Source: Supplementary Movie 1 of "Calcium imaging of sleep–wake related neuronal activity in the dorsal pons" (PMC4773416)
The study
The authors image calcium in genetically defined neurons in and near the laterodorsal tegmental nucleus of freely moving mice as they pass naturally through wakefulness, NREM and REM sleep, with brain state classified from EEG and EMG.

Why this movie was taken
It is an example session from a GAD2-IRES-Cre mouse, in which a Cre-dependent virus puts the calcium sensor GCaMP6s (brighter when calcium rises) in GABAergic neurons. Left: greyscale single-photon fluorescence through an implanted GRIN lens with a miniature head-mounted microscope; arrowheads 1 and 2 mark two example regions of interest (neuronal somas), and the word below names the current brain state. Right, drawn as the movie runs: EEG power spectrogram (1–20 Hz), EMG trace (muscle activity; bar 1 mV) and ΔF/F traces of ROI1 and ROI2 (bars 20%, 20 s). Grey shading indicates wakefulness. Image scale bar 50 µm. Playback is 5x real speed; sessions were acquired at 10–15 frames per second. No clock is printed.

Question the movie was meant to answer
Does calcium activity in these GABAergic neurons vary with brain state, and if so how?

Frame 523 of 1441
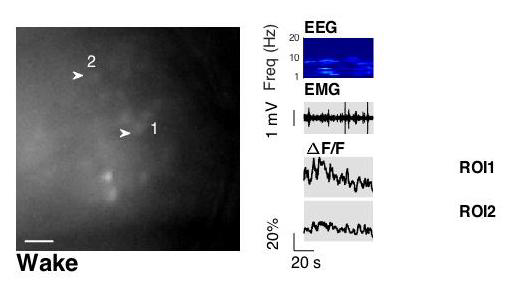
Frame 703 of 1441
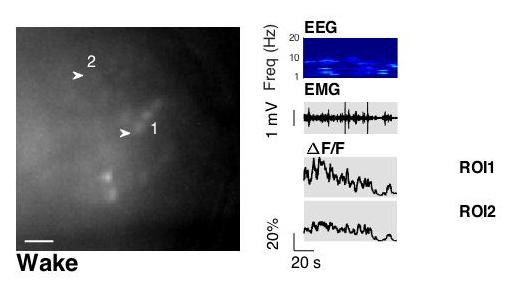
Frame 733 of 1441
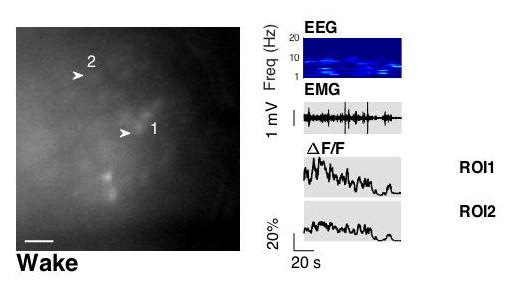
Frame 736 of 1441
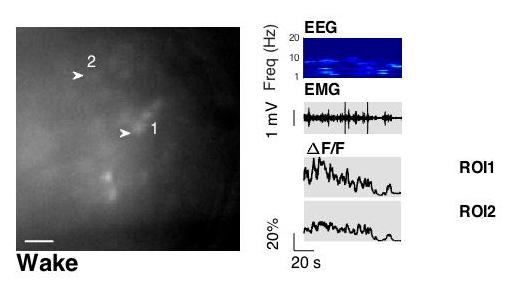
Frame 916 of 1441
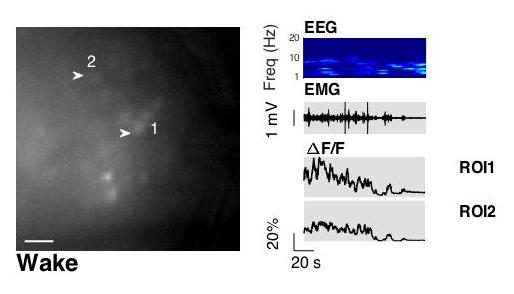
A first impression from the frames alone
The GABAergic cells fall to their floor about 70 s before NREM is scored, with no step at the NREM boundary. The frames show both traces reaching their minimum as EMG tone collapses, near frame 577. Brief burst-paired rises follow, and nothing changes when the label turns to NREM at frame 1066. It is known that arousal can fade before cortical EEG meets NREM criteria. My inference is that these cells report vigour or readiness to act, so a simple wake-versus-NREM average would hide a division inside wakefulness. Only one passage is shown.

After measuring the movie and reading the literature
Pontine GABA cells quieten before sleep is scored
In one recorded sleep onset, inhibitory neurons in a mouse's brainstem fell to near sleep-level activity as the muscles grew quiet, about 70 seconds before sleep was formally scored, and changed little when the label switched.

What could not be tested comes first: one sleep onset is shown, with no video, pupil or still-but-alert wake. Cause is therefore inferred.

The finding concerns when GABAergic neurons of the dorsal pons stop being active as a mouse goes to sleep. The timing is real here. Both plotted cells (2/2) are irregularly active for about 70 s, then collapse over a few seconds, reaching the floor about 67 s before the label becomes NREM at frame 1066. The plotted traces cannot settle the rest, because the paper's baseline is drawn through each cell's steady periods, which pulls quiet wake and NREM alike towards zero. I therefore measured the image. All 24 bright spots fell, half-way by frames 511-514, 74 s before the label. None of the 24 raw steps at the label exceeded a tenth of that fall.

'Nothing changes' is still slightly too strong. Four of 24 spots stepped down a little, and 10 of 24 were slightly brighter in quiet wake than in later NREM. After subtracting the surround, 22 of 24 fell, but 7 of 24 had label steps above a tenth of their smaller fall. Much of the signal is shared out-of-focus light.

After the fall, 4 of 4 EMG events came with calcium rises in both cells, well above a shift control. During active wake the same measure found no link. The calcium also half-fell about 5 s before the last muscle tone was lost, and Figure 1b shows near-floor calcium under high EMG (by eye). So graded vigour, as EMG shows it, is not supported. What survives is narrower: in this session active wake and settled wake differ greatly, and settled wake is close to NREM.

The likeliest account is ordinary: the animal stopped behaving actively, drowsed, and was scored NREM when slow EEG power rose. The EEG is not a clean ramp, however; just before the label 5-7 Hz power is low. Falling arousal and late scoring remain open.

The paper says transients are largest with high EMG and that activity declines 5-10 s before NREM. Its averages stop at ±20 s (Fig. 1e, Fig. 3d, Suppl. Fig. 2), where activity is already about half its post-waking level. In Figure 1b, 1 of 3 larger wake bouts repeats the early fall and 2 of 3 do not. The second movie cannot test it.

Nearby, largely GABAergic nucleus incertus cells follow running and pupil. What is left as new is one long-lead onset.

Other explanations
1. Falling arousal, not motor state (about 45%; overlaps the best explanation). FOR: calcium and EMG dissociate in active wake; calcium half-falls before the last tone is lost. AGAINST: 4/4 later EMG events are paired, though these may be brief arousals. Pupil not recorded.
2. Late scoring, the stretch already being light NREM (about 20%). FOR: EMG flat, low-frequency EEG partly raised. AGAINST: strong low-frequency power only from about x=449; low 5-7 Hz just before the label; transitions hand-adjusted in 2-s epochs. If true, much of the lead is a label effect.
3. Baseline method flattening the plotted traces (shown to be possible; about 10% as the main cause). FOR: F0 is interpolated between low-variance periods. AGAINST: raw pixels fall in 24/24.
4. Focus shift or movement artefact (about 7%). FOR: contrast dips at frames 550-600 and partly recovers; a few spots brighten after frame 650. AGAINST: no measured lateral shift (weak test); calcium lags EMG by about 2 s. Depth shift untested.
5. Shared out-of-focus light making cells look uniform (about 15%). FOR: surround falls 111.5 to 83.7. AGAINST: contrast falls in 22/24. It would not change the timing.

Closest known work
Nearest opened: PMC4773416 (source). Same cells and movie; reports EMG-linked transients and a 5-10 s average lead. Left as new: in 1 onset the fall comes about 70 s early, and quiet wake is near NREM level.
PMC6959274 (opened in passages): nucleus incertus NMB neurons in dorsal pons, about 76% GABAergic; calcium follows running speed, pupil and theta, with a small rise to arousal without locomotion. Same: largely GABAergic dorsal pontine cells varying inside wake. Differs: head-fixed, neighbouring nucleus, no sleep-onset timing in passages read.
PMC7218005 (opened in passages): VTA GABA photometry falls strongly at wake to NREM. Differs: midbrain.
PMC5783937 (opened in passages): methods separate active from quiet wake; vlPAG GABA cells.
PMC13345269 (opened in passages): silencing SLD GABA neurons promotes active wake, an opposite causal role in a nearby group.
PMC6140114 (opened in passages): says about half of pontomesencephalic GABA neurons are W/PS-max and about 45% PS-max, citing Boucetta 2014 (PMC3965793, not available).
PMC6435325 (abstract only): hippocampal calcium lower in quiet wake and slow-wave sleep than in exploration.

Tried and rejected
First soma detection failed on an array shape, rerun. Lateral drift and saturation: not the cause. EMG predicting calcium through active wake: not detected, while the same measure found coupling after the fall. 'No change at all at the label' rejected in strict form: 4/24 raw spots step down slightly and 10/24 are slightly higher in quiet wake. Plotted traces alone rejected as proof of equal levels because of F0. Second movie has no wake. Figure 1b could not be digitised. Ten searches: no minute-long pre-NREM silence in these cells in the titles and openings returned.

